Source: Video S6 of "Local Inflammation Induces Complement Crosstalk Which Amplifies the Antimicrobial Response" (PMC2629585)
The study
The authors mix bacteria with diluted human serum from healthy volunteers or infected patients and ask how serum complement acts on them under two defined conditions: "normal" (pH 7.4, 2.5 mM calcium) and "infection-inflammation" (pH 6.5, 2 mM calcium, patient serum with raised C-reactive protein). The main test organism is Pseudomonas aeruginosa.

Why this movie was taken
It is the comparison with a second species. Staphylococcus aureus strain PC1839 (written PC1389 in the caption) carries plasmid pALC1420 and expresses enhanced GFP (green). The bacteria were mixed with 10% patient serum in MES-buffered saline, pH 6.5, 2 mM calcium; 3 µl of the mixture was viewed live by fluorescence microscopy (63×1.6). Single panel, labelled "S. aureus in infection-inflammation condition". Images every 15 s for 30 min; no clock is printed. Scale bar 20 µm. The authors used the GFP fluorescence images to count bacteria killed.

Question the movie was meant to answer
What happens to the number and fluorescence of S. aureus cells during 30 min in patient serum under this condition?

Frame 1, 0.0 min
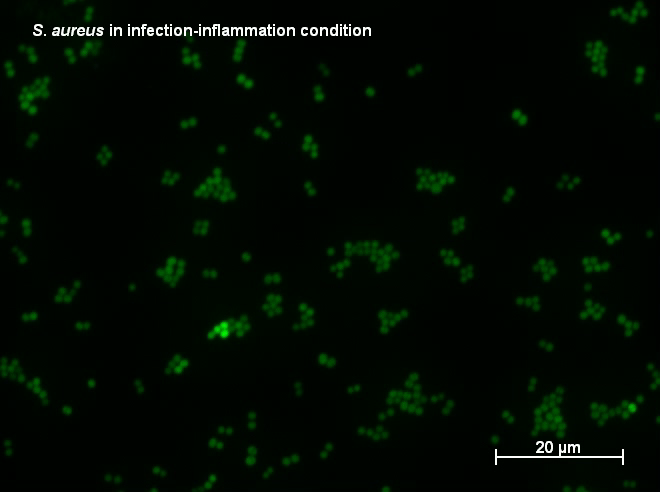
The system is *S. aureus* facing human complement with no phagocytes added. Each coccus holds plasmid-made GFP in its cytoplasm, inside a single membrane and a thick peptidoglycan wall. Serum complement can recognise bacteria through antibody, C-reactive protein or lectins such as ficolins. It then coats them with C3b and may assemble C5b-9 pores. In Gram-negative bacteria such as *Pseudomonas*, those pores attack the exposed outer membrane. In Gram-positives the wall usually keeps them from the membrane, so complement serves mainly to tag cells for phagocytes. The experiment asks whether mildly acidic, lower-calcium patient serum can nevertheless kill these cells directly. A breached envelope could let GFP leak out, so a cell would dim or vanish, although bleaching, acidification of the cytoplasm or drifting out of focus could also dim it.

At the start, the cocci retain their GFP: nearly all appear as smooth, evenly filled spheres about 1 µm across, against a dark medium with no obvious leaked protein. Pairs, tetrads and grape-like clusters reflect division in successive planes with daughters staying attached, though serum agglutination may add to the larger groups. A few much brighter cells probably carry more GFP. Complement deposition itself is unlabelled, so it cannot be judged here.

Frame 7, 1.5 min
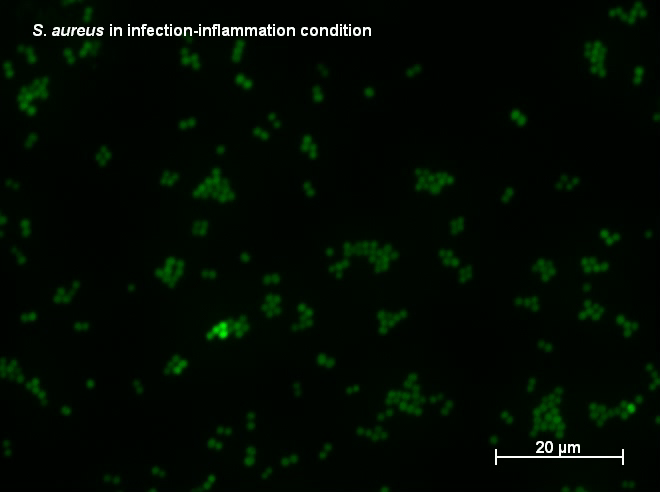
The cocci are keeping their cytoplasmic contents through the first minute and a half in serum. Every single cell, pair and cluster I can follow is still present and still filled with GFP, including the few very bright cells, and none bursts or empties. The slight softening and fading affects cells throughout the field together, so bleaching or a small focus change fits better than pore formation, which should strike individual cells at different moments.

The clusters also hold the same arrangement, with no new cells joining. This non-motile species is evidently settled on the glass, and serum agglutination is not visibly enlarging the groups here. Survival this early is only weak evidence of resistance. In serum generally, C3b coating takes minutes to build up, and it may well be under way on these walls without being visible, since it need not release any GFP.

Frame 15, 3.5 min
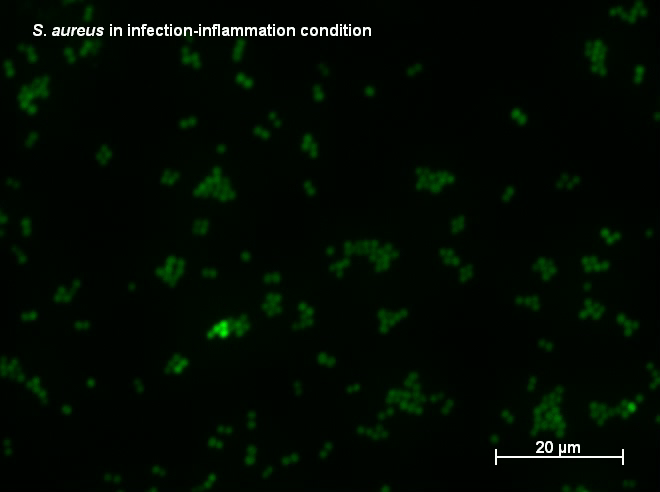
The cocci show no visible sign of being killed by the serum between 1.5 and 3.5 min. The single cells, pairs and clusters all persist in the same arrangement, and even the faintest isolated cocci, where a loss would be easiest to see, are still there. GFP fades only slightly, and cells across the field fade together, which still suggests bleaching or focus more than leakage. A modest fall in cytoplasmic pH could also dim GFP this way without breaching the membrane.

The brightest cells remain next to much dimmer neighbours in the same cluster, so the difference between them looks like a lasting one in GFP content, perhaps from plasmid copy number or expression, rather than a response to serum. No cluster gains cells, which is unsurprising over two minutes in buffered saline. Intact GFP shows retained contents, not proof of viability, and C3b could be accumulating on the walls unseen.

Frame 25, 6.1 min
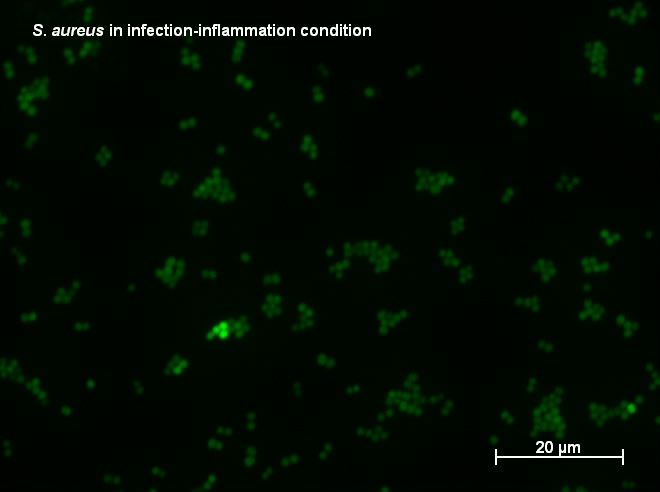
The cocci still hold their GFP after six minutes in acidic patient serum, with no sign that complement is breaching any of them. Pairs, tetrads and clusters keep the same members, and the faint isolated cocci remain. No cell empties abruptly while its neighbours stay filled, as lytic killing of individual cells would predict.

The cell outlines are slightly crisper than at 3.5 min, so the earlier softening was probably focus, at least in part. The ordinary cocci are marginally dimmer as a group, while the few brightest cells do not visibly fade. Slow bleaching plus refocusing could explain this, and a small fall in cytoplasmic pH remains possible.

In other work, complement pores seldom get through the thick staphylococcal peptidoglycan to the membrane, and the intact cells here fit that protection. They cannot show whether complement was activated at all, since C3b on the wall would be invisible.

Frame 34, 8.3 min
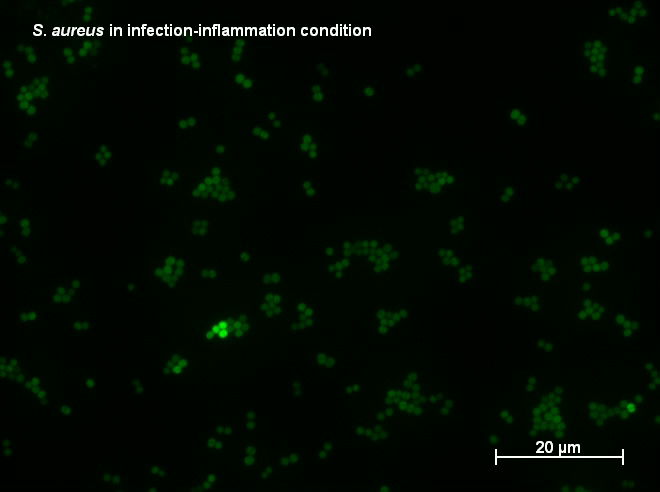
The cocci are still keeping their GFP after eight minutes in acidic patient serum, and the evidence is now stronger because refocusing shortly before 8.1 min resolves the individual cells. Within the clusters, nearly every coccus appears as a separate, round, evenly filled body. None looks collapsed or like a dim, emptied ghost beside full neighbours, which is what scattered pore formation should leave. The single cells, pairs and tetrads from 6.1 min are all still present, including the faintest.

The cells seem smaller and more separated only because of the sharper focus. Their positions are unchanged, so they have neither shrunk nor come apart. This also supports focus as the main cause of the earlier softening, although it does not rule out slow bleaching or a slight drop in cytoplasmic pH.

The envelopes are therefore evidently still holding in protein, probably because the thick wall keeps C5b-9 from the membrane. Smaller leaks of ions, or loss of viability without GFP release, would go unseen.

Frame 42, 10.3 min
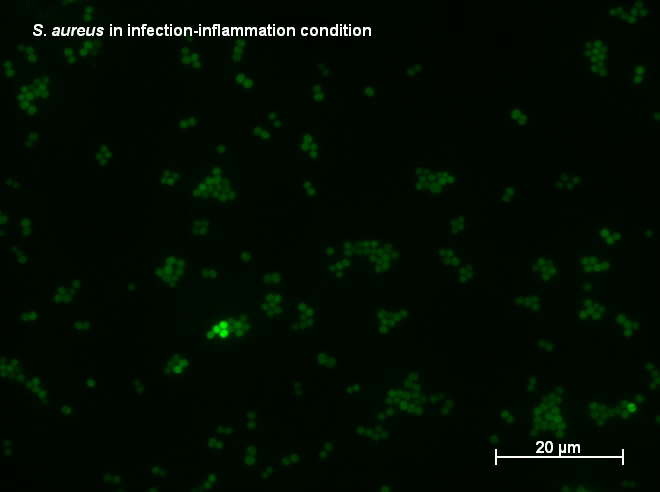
The cocci still show no lysis between 8.3 and 10.3 min. Every single cell, pair, tetrad and cluster I can follow remains in place, and no coccus empties abruptly beside its neighbours. Serum neither visibly gathers more cells together nor breaks the groups apart.

A slower change is building up, however. Ordinary cocci lose about 7% of their GFP signal in these two minutes, so a typical cell is now a little over a quarter dimmer than at the start, while the few brightest cells have not faded. Bleaching is the simplest reading, although slow acidification or leakage could contribute.

The medium also looks slightly brighter by the end. This arrives within about half a minute and no coccus loses its contents then, so stray light fits better than GFP released by lysis.

Ten minutes of intact cells strengthens the case that 10% patient serum is not quickly opening these envelopes, probably because the thick wall shields the membrane. Slower killing, or death without GFP release, remains possible.

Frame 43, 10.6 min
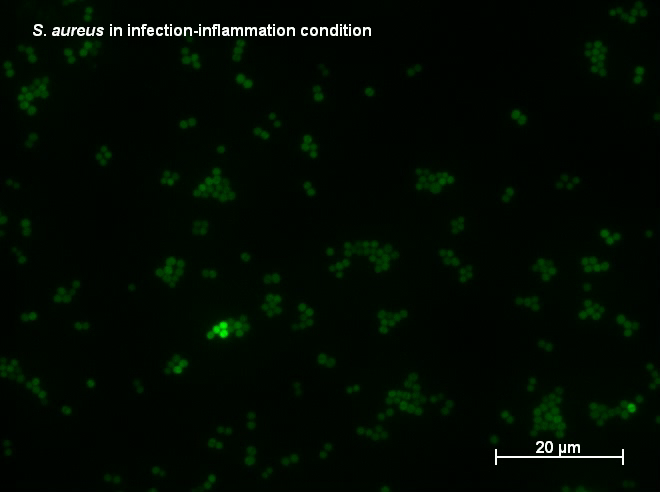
The cocci did not visibly change over these 15 seconds. The single cells, pairs, tetrads and clusters keep the same members and stay filled with GFP, including the faint tetrads and the few very bright cells beside dim neighbours. A dimming of a few percent is shared across the field and the medium dims with it, so it reflects the light rather than damage to individual cells. Medium brightened by dissolved GFP would not be expected to darken again this fast, which weakens leakage as the cause of the brightening at 10.3 min.

The interval is too short to add much evidence for resistance. It does show that no coccus is caught losing its GFP from one image to the next, as a sudden rupture of its envelope would cause. The walls and membranes are therefore still holding in protein under acidic patient serum, while any C3b building up on the walls would remain unseen.

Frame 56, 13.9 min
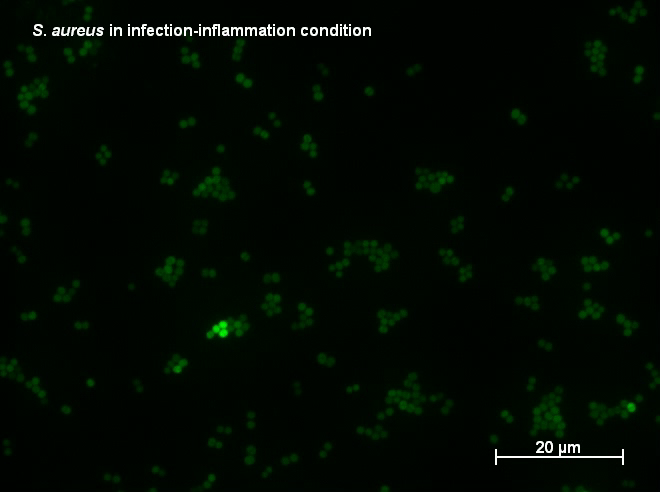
The cocci are still present and show no lysis near the halfway point of the recording. Every single cell, pair, tetrad and cluster I can follow keeps its members between 10.6 and 13.9 min, and none darkens abruptly.

The gradual loss of GFP signal is becoming unequal between cells. A typical coccus is now at about two thirds of its starting brightness, but most lie anywhere between about 54% and 85%. The tetrad below the triangular cluster has fallen to just over half, while clustermates nearby have faded less. Bleaching alone should act similarly on the same protein under the same light, so unequal fading leaves room for differences in cytoplasmic pH or slow leakage. Enhanced GFP loses part of its fluorescence as pH falls toward 6, so a coccus leaky to protons in this pH 6.5 buffer could dim without losing protein.

The few brightest cells have not faded. Display limits might hide fading in the very brightest group, but not in the single bright coccus at the end of a short chain, which is well within range.

No coccus visibly divides either, so the stable cell number reflects persistence rather than growth replacing losses.

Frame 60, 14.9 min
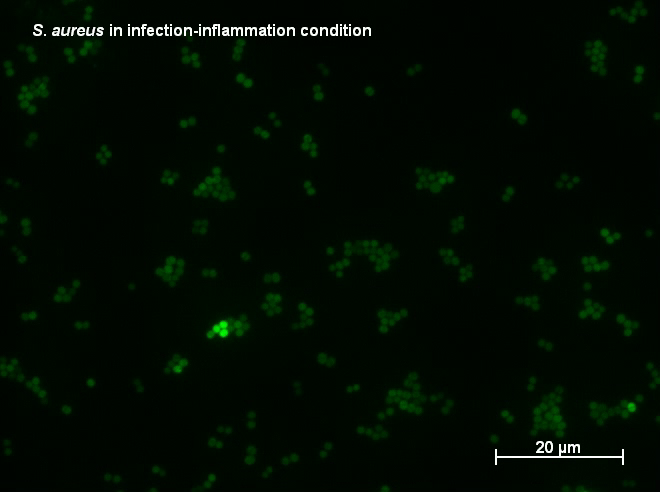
The cocci did not visibly change over this minute: at nearly 15 minutes in acidic patient serum their GFP signal is steady from 13.9 min. Every single cell, pair, tetrad and cluster I can follow keeps its members, and even the faintest pair, lying apart from the clusters, persists from image to image. No coccus empties beside a filled neighbour, and the very bright cells stay bright next to their dim clustermates.

Half the recording has now passed without a visible lysis. That makes rapid, direct killing by complement unlikely here, and the thick peptidoglycan is probably still keeping any C5b-9 away from the membrane. The faint pair began dimmer than most cells, so it probably holds less GFP, but it has also faded to about half of its start while a typical coccus keeps about two thirds. That is a slow decline rather than a burst, and bleaching, pH and slow leakage all remain possible. C3b coating and loss of viability without protein release remain invisible.

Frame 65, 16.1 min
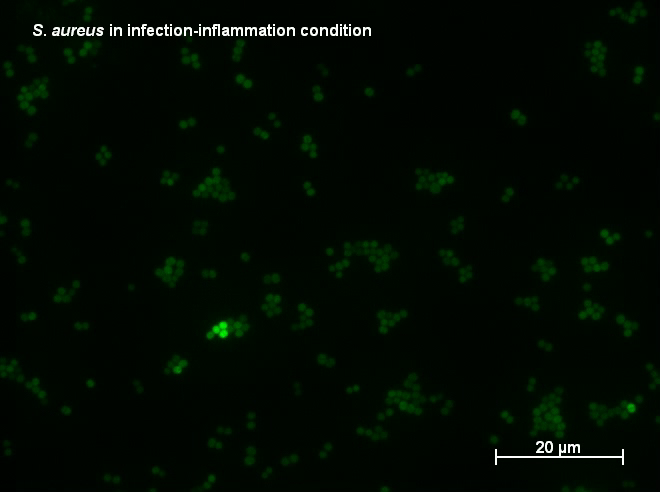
The cocci did not visibly change between 14.9 and 16.1 min, apart from a dimming of about 6% that ordinary cells share across the field. The single cells, pairs, tetrads and clusters keep the same members. No coccus suddenly loses its GFP, so no envelope has visibly ruptured after 16 minutes in acidic patient serum.

A nearly equal step in so many cells at once points to bleaching or the light. It adds, though, to an unequal total: most cocci now hold between about half and four fifths of their starting signal. The fade matters most for the faintest cells, such as the dim isolated pair below the central clusters, now a little under half of its own starting brightness. If one of these drops out of sight later, gradual fading could explain it as easily as killing. The sudden loss of GFP from a well-filled coccus would be much stronger evidence of a breached membrane, and none has occurred. Slow leakage or a fall in cytoplasmic pH remains possible in the faster-fading cells, and C3b coating remains invisible.

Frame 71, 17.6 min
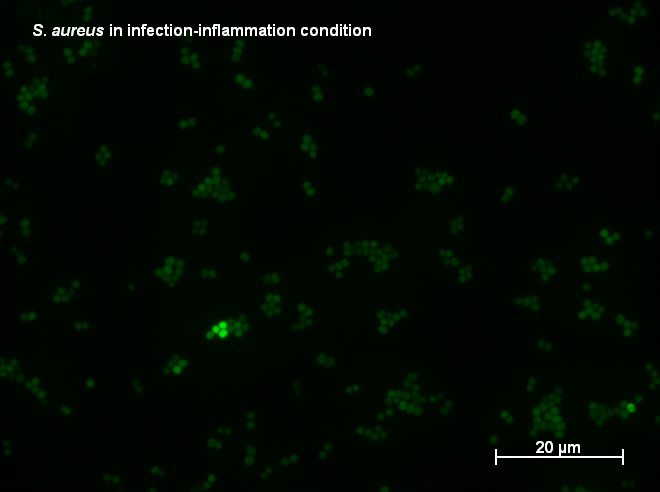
The cocci did not visibly change between 16.1 and 17.6 min. Every single cell, pair, tetrad and cluster I can follow keeps its members and its GFP, and even the dimmest isolated pair below the central clusters is still just detectable. Any further dimming is slight and shared, so it does not point to leakage from individual cells.

In other work, serum complement that can lyse a susceptible bacterium often does so within minutes to tens of minutes. Intact cells at this stage therefore fit a real barrier better than a simple delay, though a slow start in 10% serum is not excluded. The thick wall is probably the main barrier. *S. aureus* can also secrete inhibitors of C3 convertases, such as SCIN, but this movie cannot show whether they contribute here or how much C3b reaches the walls.

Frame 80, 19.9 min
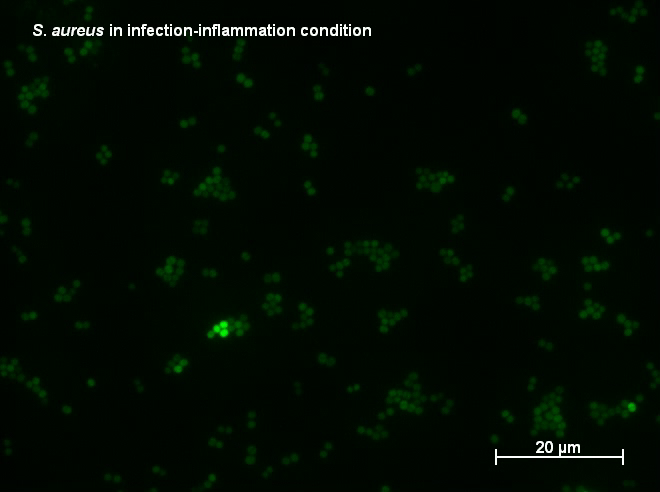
The cocci did not visibly change between 17.6 and 19.9 min. The single cells, pairs, tetrads and clusters keep the same members and stay filled with GFP. The dimmest pair below the central clusters is still just detectable, so no cell has yet been lost even to gradual fading. No coccus visibly swells or collapses either, which suggests that the walls are still containing turgor as well as protein.

After nearly 20 minutes, this also bears on serum factors other than complement. In other work, acute-phase serum can contain group IIA phospholipase A2, a calcium-dependent enzyme that gets through Gram-positive walls and attacks the membrane. If it or any other such factor is active in this patient serum, it has not visibly released GFP at this dilution. Milder membrane damage or loss of viability could still go unseen, as would C3b on the walls.

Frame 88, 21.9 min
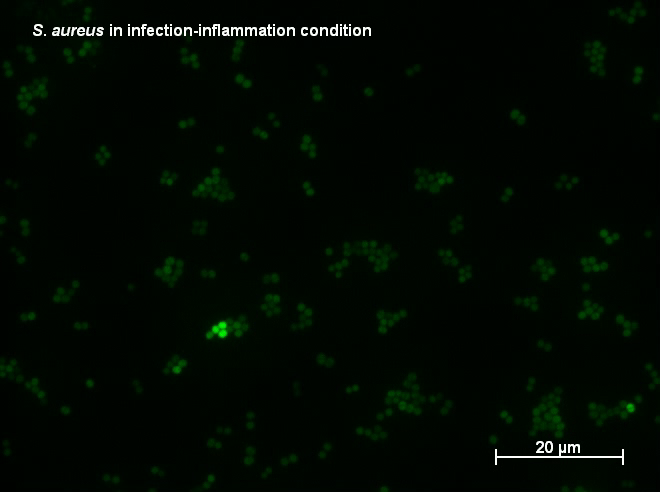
The cocci did not visibly change between 19.9 and 21.9 min. The single cells, pairs, tetrads and clusters keep the same members, and the dimmest pair below the central clusters is still detectable. The typical coccus holds its brightness across these two minutes, at about three fifths of its starting signal, so the fade has nearly paused. The fall was steeper in the opening minutes, as expected when bleaching runs down, whereas progressive membrane damage would more likely speed up.

The longer survival also bears on delayed damage. In other work, the proton gradient across the *S. aureus* membrane helps hold its wall-cutting autolysins in check by acidifying the wall (PMC3402425), so a cell whose membrane is de-energised may lyse some time after the first insult. No coccus has yet done so, which argues modestly against severe early injury to the membrane. It does not exclude it, because the major autolysin is less active at acidic pH and this buffer is mildly acidic. Complement on the wall and loss of viability without lysis remain invisible.

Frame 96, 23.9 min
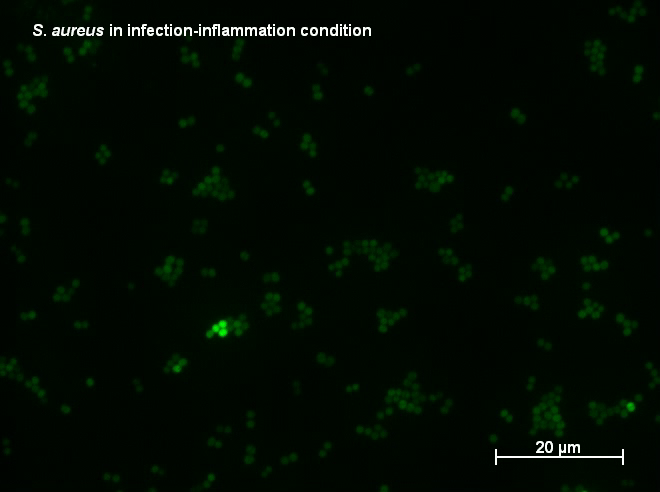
The cocci did not visibly change between 21.9 and 23.9 min. The single cells, pairs, tetrads and clusters keep the same members and their GFP, and the dimmest pair below the central clusters is still just detectable. The medium is marginally brighter and the cells slightly softer, but no coccus has emptied to supply leaked protein, so stray light or defocus fits better than lysis.

The field holds a few hundred cocci, so even lytic killing of a few percent of them should have shown by now. Resistance therefore looks like a property of nearly the whole population, as expected if every cell has the same thick wall, rather than of a hardy subset. The movie alone cannot show that the serum's complement was active. That needs a susceptible species in the same serum, and C3b on these walls would remain unseen.

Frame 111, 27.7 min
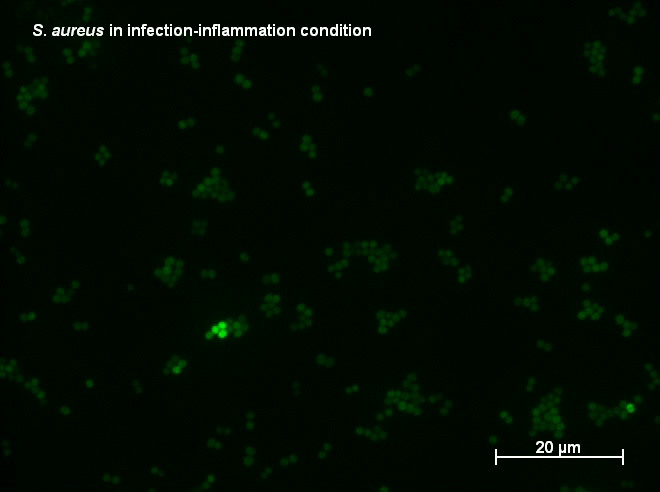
The cocci are still not lysing: after nearly 28 of the 30 minutes in acidic patient serum, the single cells, pairs, tetrads and clusters keep the same members, and even the dimmest pair below the central clusters is detectable. The ordinary cells lose only about 3% more signal since 23.9 min. In dilute serum and buffer, they probably make too little new GFP to replace what bleaches.

So far, the answer is a stable cell number with a substantial, gradual and unequal loss of fluorescence. A typical coccus now has a little over half of its starting signal, but most lie between about 40% and 80%, and the few brightest have hardly faded. Within the triangular cluster, some members have lost much more than others. Bleaching probably explains most of this, while differences in pH or slow leakage could explain the spread.

The thick wall probably keeps C5b-9 from the membrane. In other work, host clearance of *S. aureus* relies heavily on neutrophils engulfing cells tagged with C3b and antibody, and this mixture has no added phagocytes. The surviving cells therefore show resistance to lytic killing, not to complement-assisted killing as a whole, and viability is untested.

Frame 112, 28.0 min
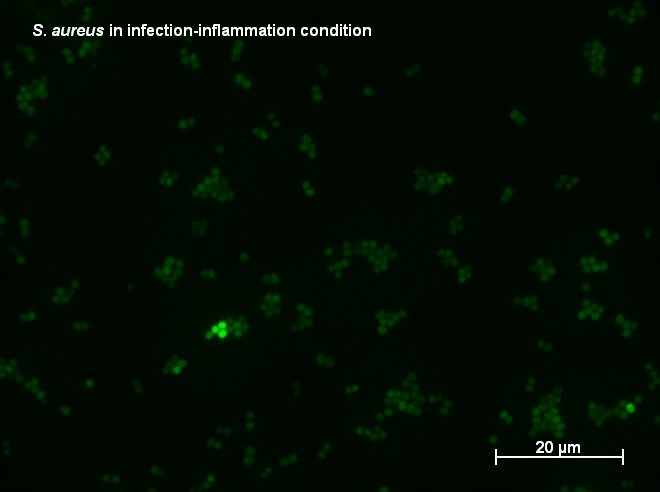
The cocci did not visibly change over these 15 seconds. The single cells, pairs, tetrads and clusters keep the same members and their GFP, from the few very bright cells to the dimmest pair below the central clusters. Their signal rises by several percent across the field at once, so the light fluctuated and no individual cell was injured.

The retained GFP mainly reports on the membrane. In other work, a C5b-9 pore is 10 to 11 nm wide (PMC12077172), enough for GFP to pass, and peptidoglycan is a mesh that proteins of roughly this size can probably cross, if slowly. A coccus with large membrane pores should therefore empty ahead of its neighbours. None has emptied, but some have dimmed ahead: the tetrad below the triangular cluster keeps only about two fifths of its starting signal while other cocci nearby keep more. Its decline is smooth from the beginning, with no step marking the opening of a pore. It fits faster bleaching or acidification at least as well as a slow leak, and the movie cannot separate these. Loss of viability and C3b on the wall remain untested.

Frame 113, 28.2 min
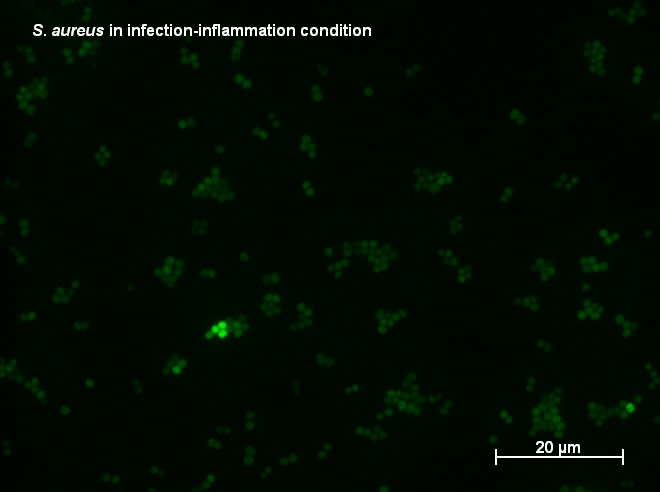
The cocci did not visibly change over these 15 seconds. The single cells, pairs, tetrads and clusters keep the same members and their GFP, including the now faint tetrad below the triangular cluster, which began well filled, and the very bright cells beside dim clustermates. The ordinary cells look very slightly dimmer together, within the usual variation between images, so no coccus is caught losing its contents here.

The wall can plausibly let a protein as small as GFP (about 27 kDa) seep out yet still block complement. C5b-9 assembles near the surface where C3b is deposited and exceeds a megadalton, so on a thick wall it would probably form too far from the membrane to insert. In other work, C5b-9 assembles on the surface of live streptococci, Gram-positives thought to resist it because of their wall (PMC7820895), and *S. aureus* in human serum generates C5b-9 that is shed in soluble form (PMC9402229). Either outcome could be occurring here, but the complex is unlabelled.

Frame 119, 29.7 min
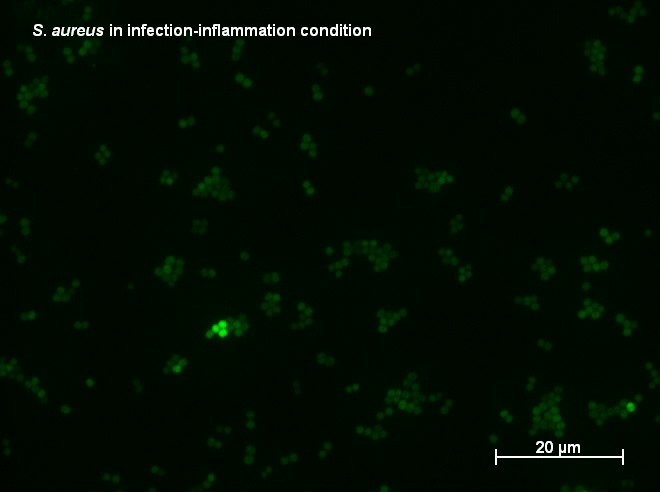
The cocci reach nearly 30 minutes in acidic patient serum without a visible lysis. The single cells, pairs, tetrads and clusters keep the same members, and the faint tetrad below the triangular cluster and the dimmest pair below the central clusters are still detectable. The answer to the movie's question is therefore a steady cell number with a gradual loss of about 45% of the GFP signal in a typical coccus. The loss differs between cells, from almost none in the brightest to more than 60% in the fastest-fading. Bleaching is the likeliest main cause, with acidification or slow leakage in some cells not excluded.

In other work, acidic pH strengthens the binding of C-reactive protein to ficolin-2 (PMC6305747), which could increase complement deposition on bacteria. If that happens here, the extra C3b has not translated into visible lysis, probably because the wall blocks the final, pore-forming step however strongly the earlier steps are driven. Confirming this would need labelled C3b and C5b-9, colony counts, and a heat-inactivated serum control for this species.

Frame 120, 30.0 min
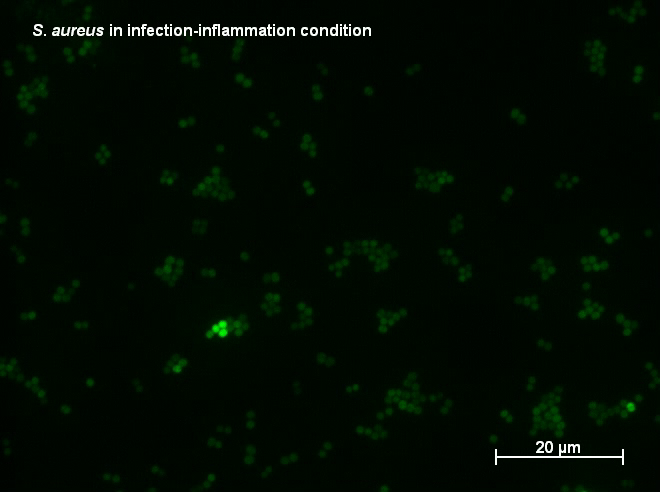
The cocci did not visibly change over the last 15 seconds, so the recording ends with the whole population still visible and holding GFP. The single cells, pairs, tetrads and clusters keep the same members, and the dimmest pair below the central clusters remains detectable. The medium is faintly brighter than at the start, but it has risen and fallen between images and drops again in this last one. It therefore looks more like stray light than leaked GFP accumulating around the cells.

With no abrupt lysis seen among about 290 cocci, the fraction lysed within 30 minutes is probably no more than about one percent. In this acidic patient serum, then, *S. aureus* resists rapid direct lysis, most likely because its thick wall keeps C5b-9 from the membrane. *Pseudomonas* exposes its outer membrane and lacks that barrier. In the study's companion movie under the same named condition, most *P. aeruginosa* cells fade out of sight within 30 minutes, so this condition can remove a susceptible species. Complement deposition on the wall, slow leakage and the cocci's viability remain untested here.

